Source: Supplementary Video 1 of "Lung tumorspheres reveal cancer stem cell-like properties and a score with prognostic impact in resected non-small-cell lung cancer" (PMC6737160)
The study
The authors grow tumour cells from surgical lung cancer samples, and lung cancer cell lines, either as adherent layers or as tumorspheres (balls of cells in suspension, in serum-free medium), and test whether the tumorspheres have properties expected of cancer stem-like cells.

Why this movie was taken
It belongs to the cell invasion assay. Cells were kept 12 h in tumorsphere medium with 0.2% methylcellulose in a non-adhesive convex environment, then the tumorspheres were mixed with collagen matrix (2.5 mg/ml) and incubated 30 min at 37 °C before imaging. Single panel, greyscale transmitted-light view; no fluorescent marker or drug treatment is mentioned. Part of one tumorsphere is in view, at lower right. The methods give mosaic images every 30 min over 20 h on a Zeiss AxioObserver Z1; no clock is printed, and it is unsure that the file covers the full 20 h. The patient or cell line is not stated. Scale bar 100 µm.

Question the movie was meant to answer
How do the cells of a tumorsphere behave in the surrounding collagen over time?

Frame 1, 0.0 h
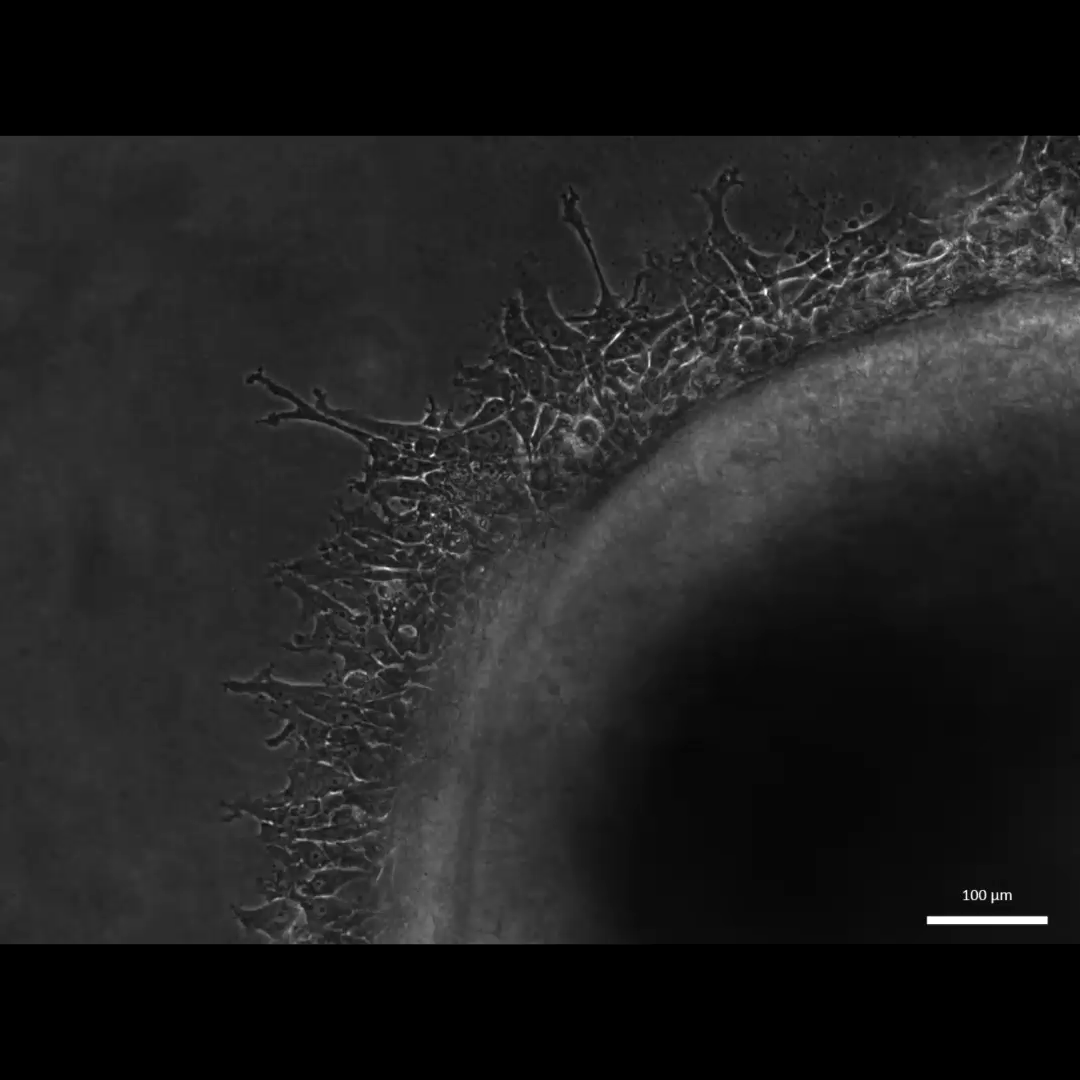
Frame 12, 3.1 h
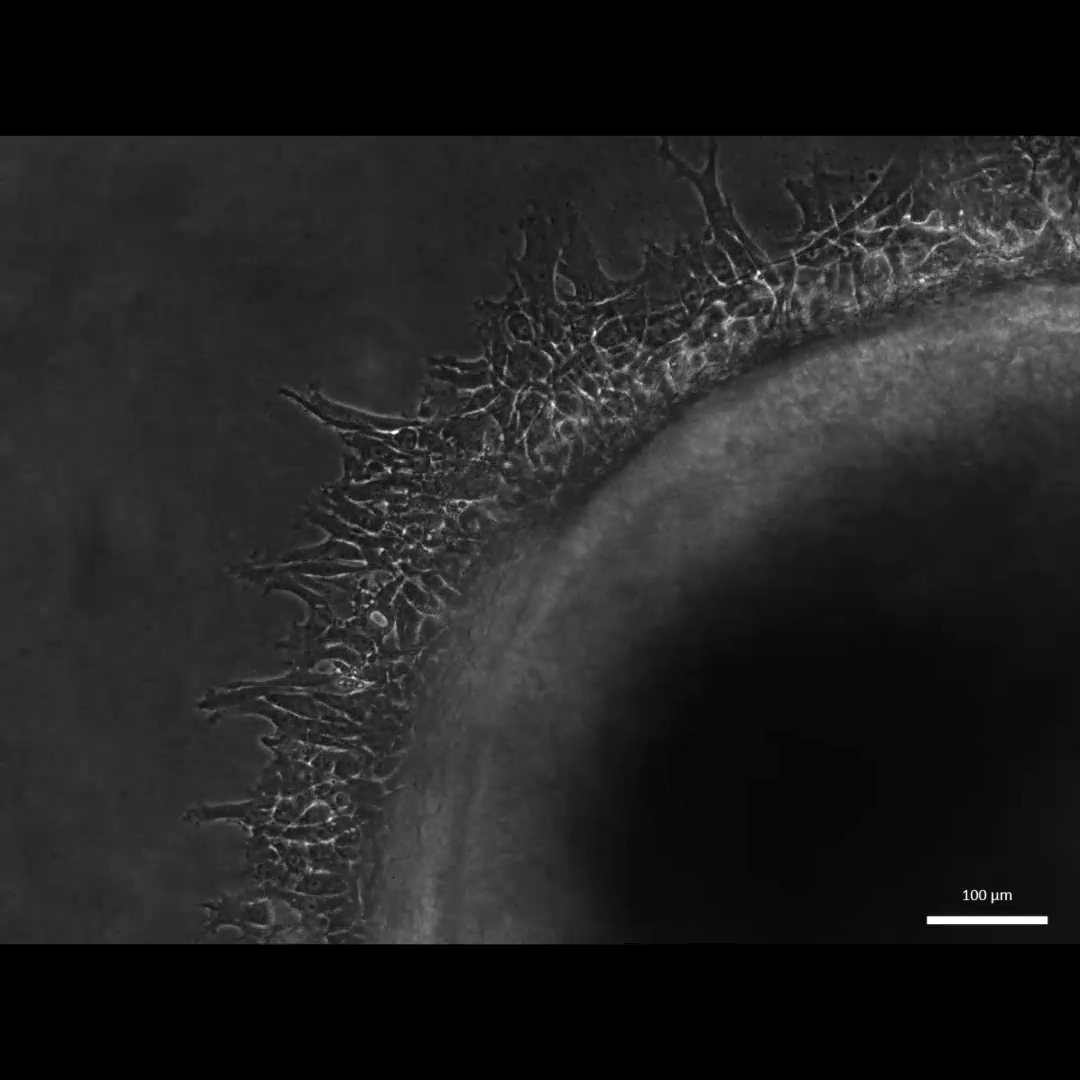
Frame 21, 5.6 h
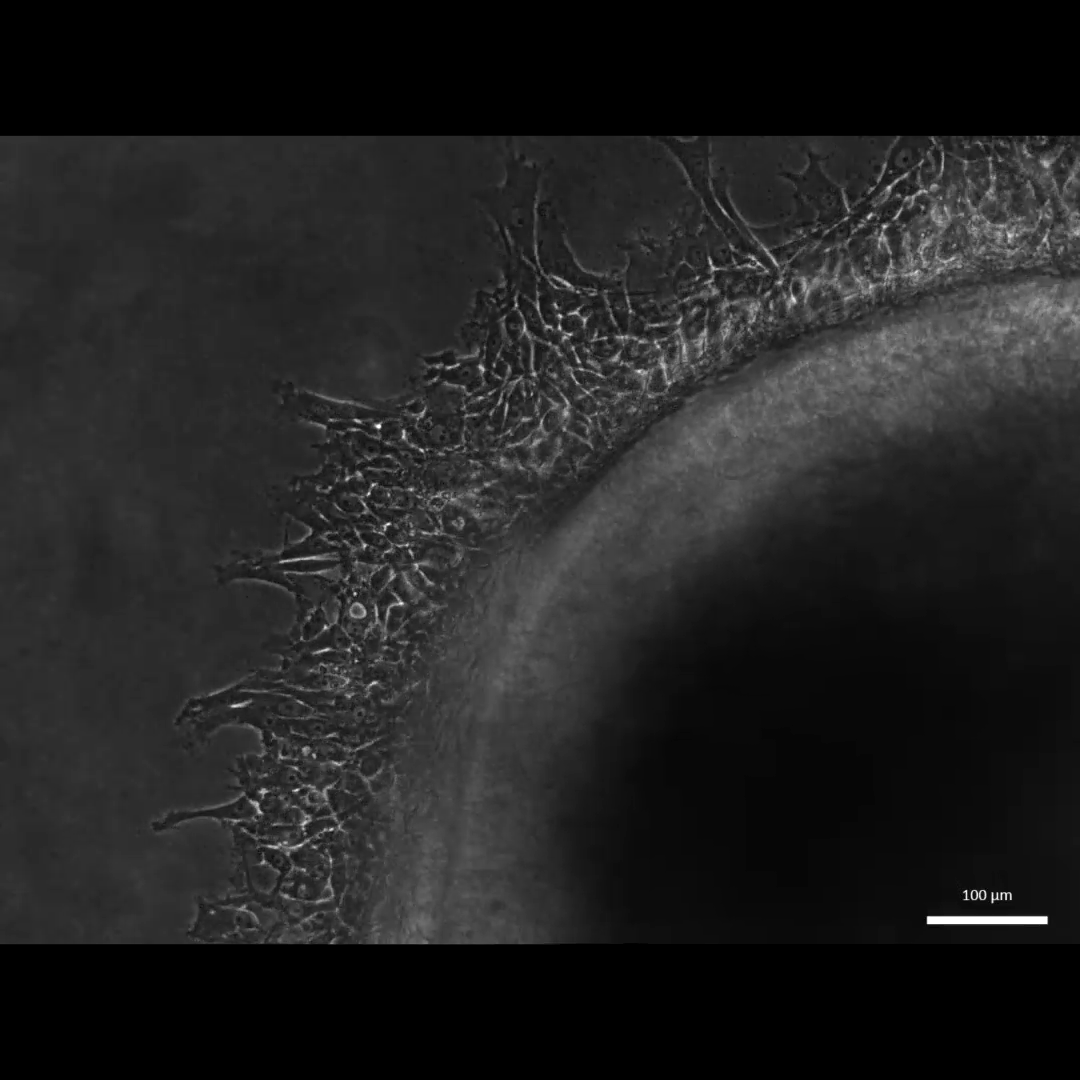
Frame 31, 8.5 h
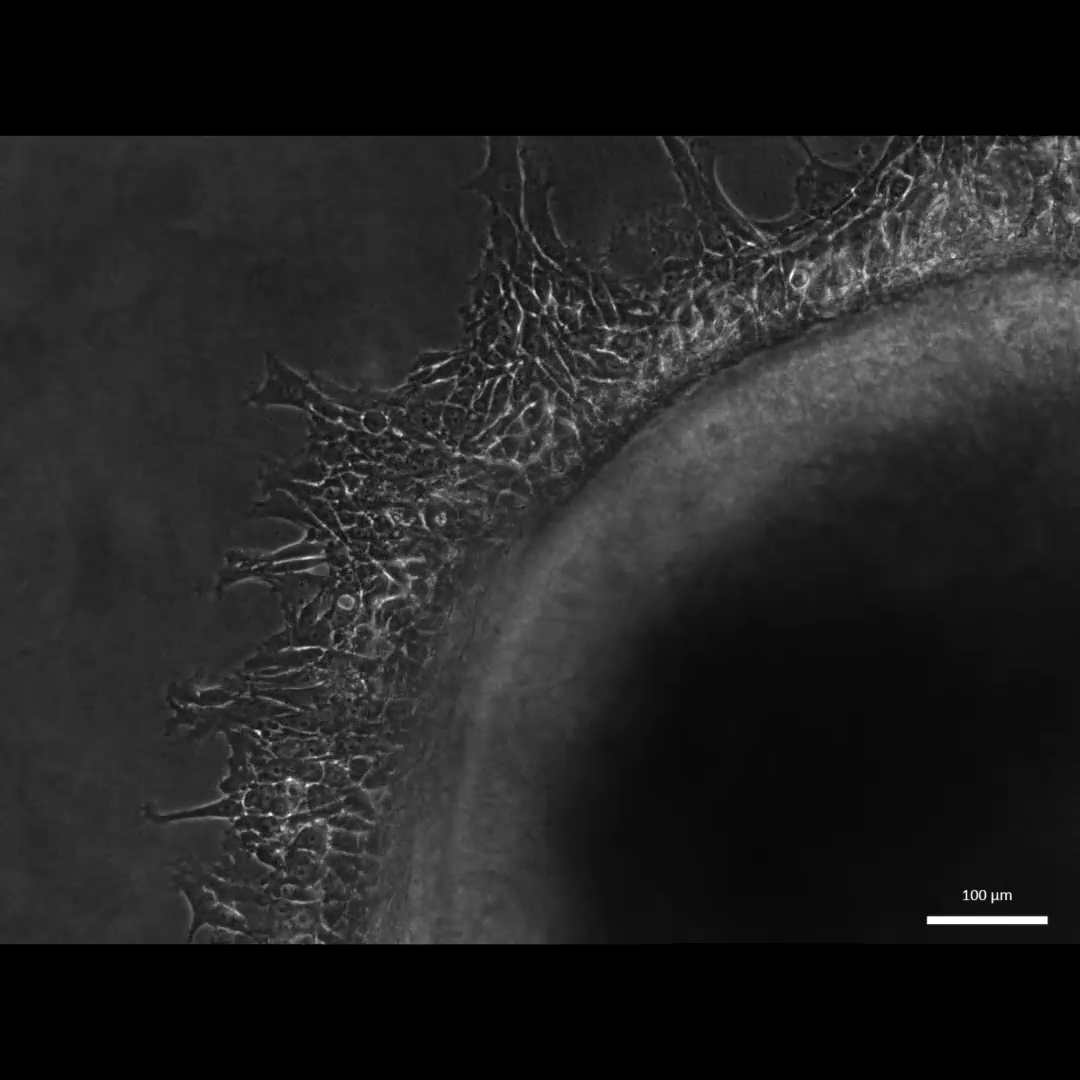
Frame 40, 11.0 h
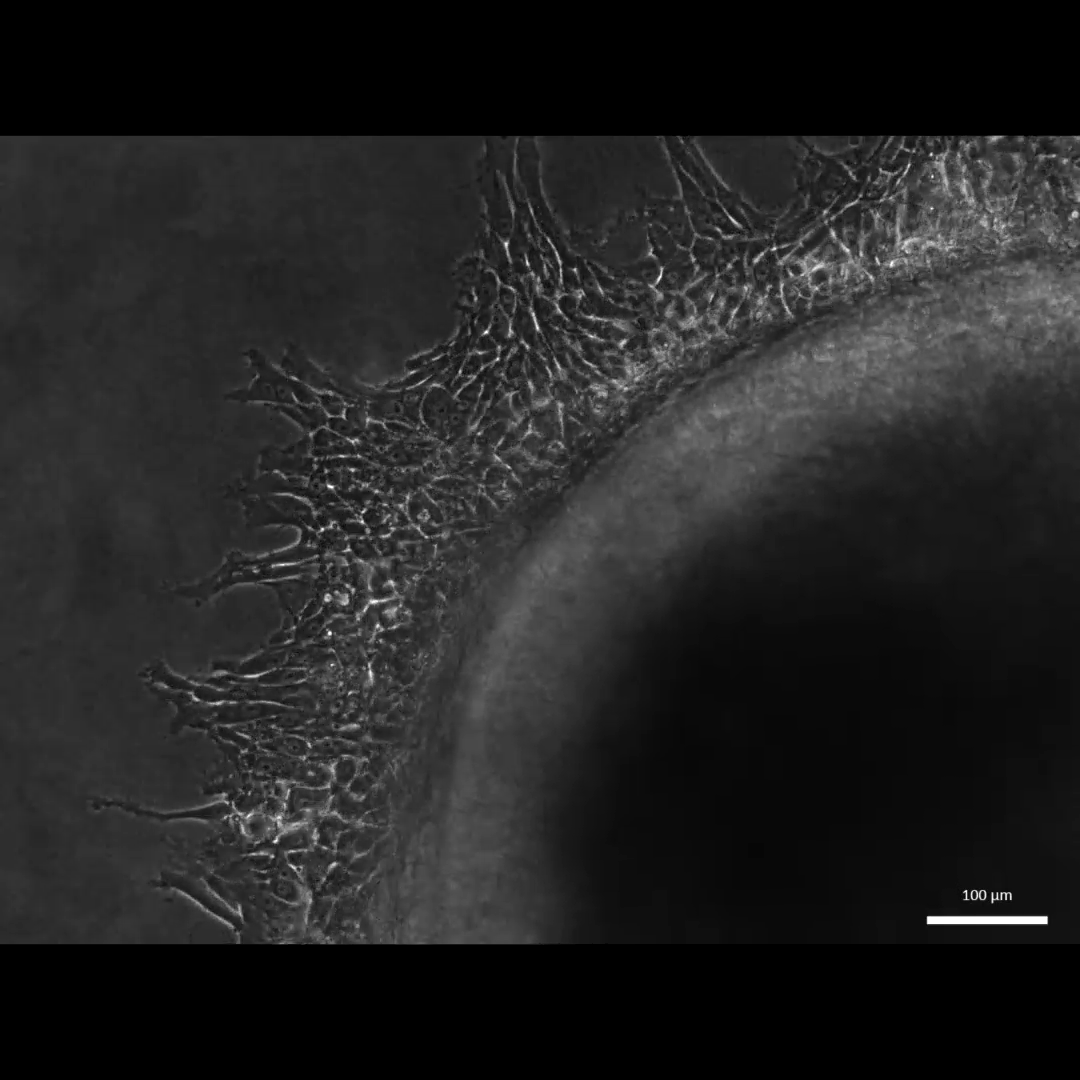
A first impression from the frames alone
Steady, graded outward tissue flow that does not follow leader surges. Frames and notes: the mean fringe flow stays near 4 µm per hour while individual tips burst, stall or slip. Motion is slowest inside the sphere, faster at the rim and faster in the fringe. Inference: invasion rate may be set by tissue-scale traction and supply, while leaders mainly shape the edge. This separates the pace of invasion from leader activity, which a simple leader-drags-followers picture does not predict.

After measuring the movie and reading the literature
Tumour cells stream outward, faster outside the ball
Around one lung tumour ball, cells stream outward about twice as fast as the ball's own edge moves and slow by about a quarter during the film, and none of 18 forward pushes by front cells was followed by an unusual speed-up of the whole cell stream behind it.

The movie cannot test what sets the pace of invasion: it has no forces, nuclei, division counts or leader removal, and there is one sphere without a control. What can be tested is whether the outward flow is real, graded, steady, and independent of leader surges.

The 73 frames hold 31 distinct images. At the Methods' 30 min interval that is 15 h, not 20 h, so hourly speeds are uncertain by a third.

Image velocimetry, checked on a synthetic shift, shows nearly all of the fringe moving outward; under 1% of vectors point inward. Speed is about 1.3 µm per interval inside the sphere, 1.6 at the rim and 3.0 in mid-fringe, dropping to 2.4 in the outermost fringe. Directions follow the arc, so this is expansion and not stage drift. The gradient is real, though it peaks behind the edge. The mean, 4.3 µm/h on the 20 h clock, matches the reader's figure. It is not steady: fringe speed falls by 24% and rim speed by 31%.

Do leaders matter? I tracked ten tips and counted their surges. Of 21, 18 were testable. Flow behind rose after 11, close to half, and beyond the chance limit after none; in the outer fringe alone it passed the limit after one, as chance predicts. Single-event changes under about 30% would be missed, but across all steps a linear coupling of 5% of tip speed would have shown, and none did at any lag from -4 to +6.

Some measurements go the other way. Three-interval averages give a weak positive link, about 2% of tip speed, without clear direction. Fixed sectors give a weak link with flow slightly ahead of the tip. Near 216 degrees a tip retracted 37 µm, re-extended, and outer flow behind it then rose from 2 to over 4 µm per interval; against random places and times that rise is not unusual. Cells also converge into a finger at the top.

The best reading is ordinary spheroid spreading, with leader bursts being largely local shape change. Crawling and supply are inferences, and steady pulling by leaders would escape a surge test.

The source paper says only that the spheres invade collagen, and no figure shows this experiment. A core-to-front velocity gradient with gradual slowing is published for wetting breast cancer spheroids (PMC12442610), and follower control of leaders for epithelial sheets (PMC6110746). What remains is a modest new case: 18 surges, one sphere, weak or no coupling.

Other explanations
1) Leaders drag followers. About 10% as main driver. For: the rise after re-extension at 213-220 degrees, one outer-fringe surge at 187 degrees at the 99th percentile, and fast flow in the top finger's neck, 7-9 µm per interval at intervals 11-13. Against: 0 of 18 surges beyond chance for the whole fringe; the finger's base went only from 2.9 to 3.5 over intervals 10-12, values it had also before the surge. Sustained pulling by leaders would not show as a surge response, so this is weakened, not refuted.
2) Followers push or pre-set leaders. About 10%, not exclusive of the best explanation. For: in fixed sectors the correlation peaks with flow 1-2 intervals ahead of the tip, as published for traction and stress behind future leaders in MDCK sheets. Against: no lead in tracked tips.
3) Drift, zoom or focus change. About 5% as cause of the fringe flow. Drift is excluded by direction. A zoom would carry the fringe at about the rim's speed, not twice it; it could contribute to sphere expansion.
4) Division pressure. Untested; divisions were not counted.

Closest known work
Nearest: PMC12442610 (opened): breast cancer spheroids wetting coated glass; image velocimetry shows a velocity gradient from core toward leading front and, after an early peak, a slow steady decrease in speed. Same: gradient, outward flow, decline. Differs: cell type, matrix, up to 30 µm/h; the passages read do not test tip surges against flow. Left as new here: only the surge count and the weak coupling, in one lung tumorsphere.
PMC11285874 (opened): aggregates on patterned gels; outward monolayer flow, protrusions that repeatedly extend and retract. Differs: confinement, inward flow.
PMC6110746 (opened): MDCK wound edge; traction and stress rise in followers before leaders emerge, and followers' velocity extends up to about 200 µm behind a leader. Same question; differs in a flat epithelium with force data.
PMC13639091 (opened): spheroids in collagen with streams from the core; in the passages read, velocimetry measures bead displacement.
PMC6358060 (opened): invaded area of collagen-embedded spheroids only.
PMC5664975 (not opened, abstract): review questioning whether followers are subordinate to front cells.

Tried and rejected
My first draft called the 213-220 degree event a plain refutation; tested against random places and times it lies at the 75-80th percentile, so that wording was withdrawn. Frame-by-frame timing was rejected because most frames are repeats. The first edge extraction failed from a transposed array and was fixed. Correlation of net tip advance with mean flow between sectors (-0.69; mean edge -0.57) was set aside: neighbouring sectors are correlated and both vary smoothly over about 40 degrees. Velocity windows at single tips were not used, because the still background biases them to zero. Three of 21 surges lay too close to the start or end to test. The finger leaving the top of the frame could not enter the tip test and was checked with fixed boxes only.

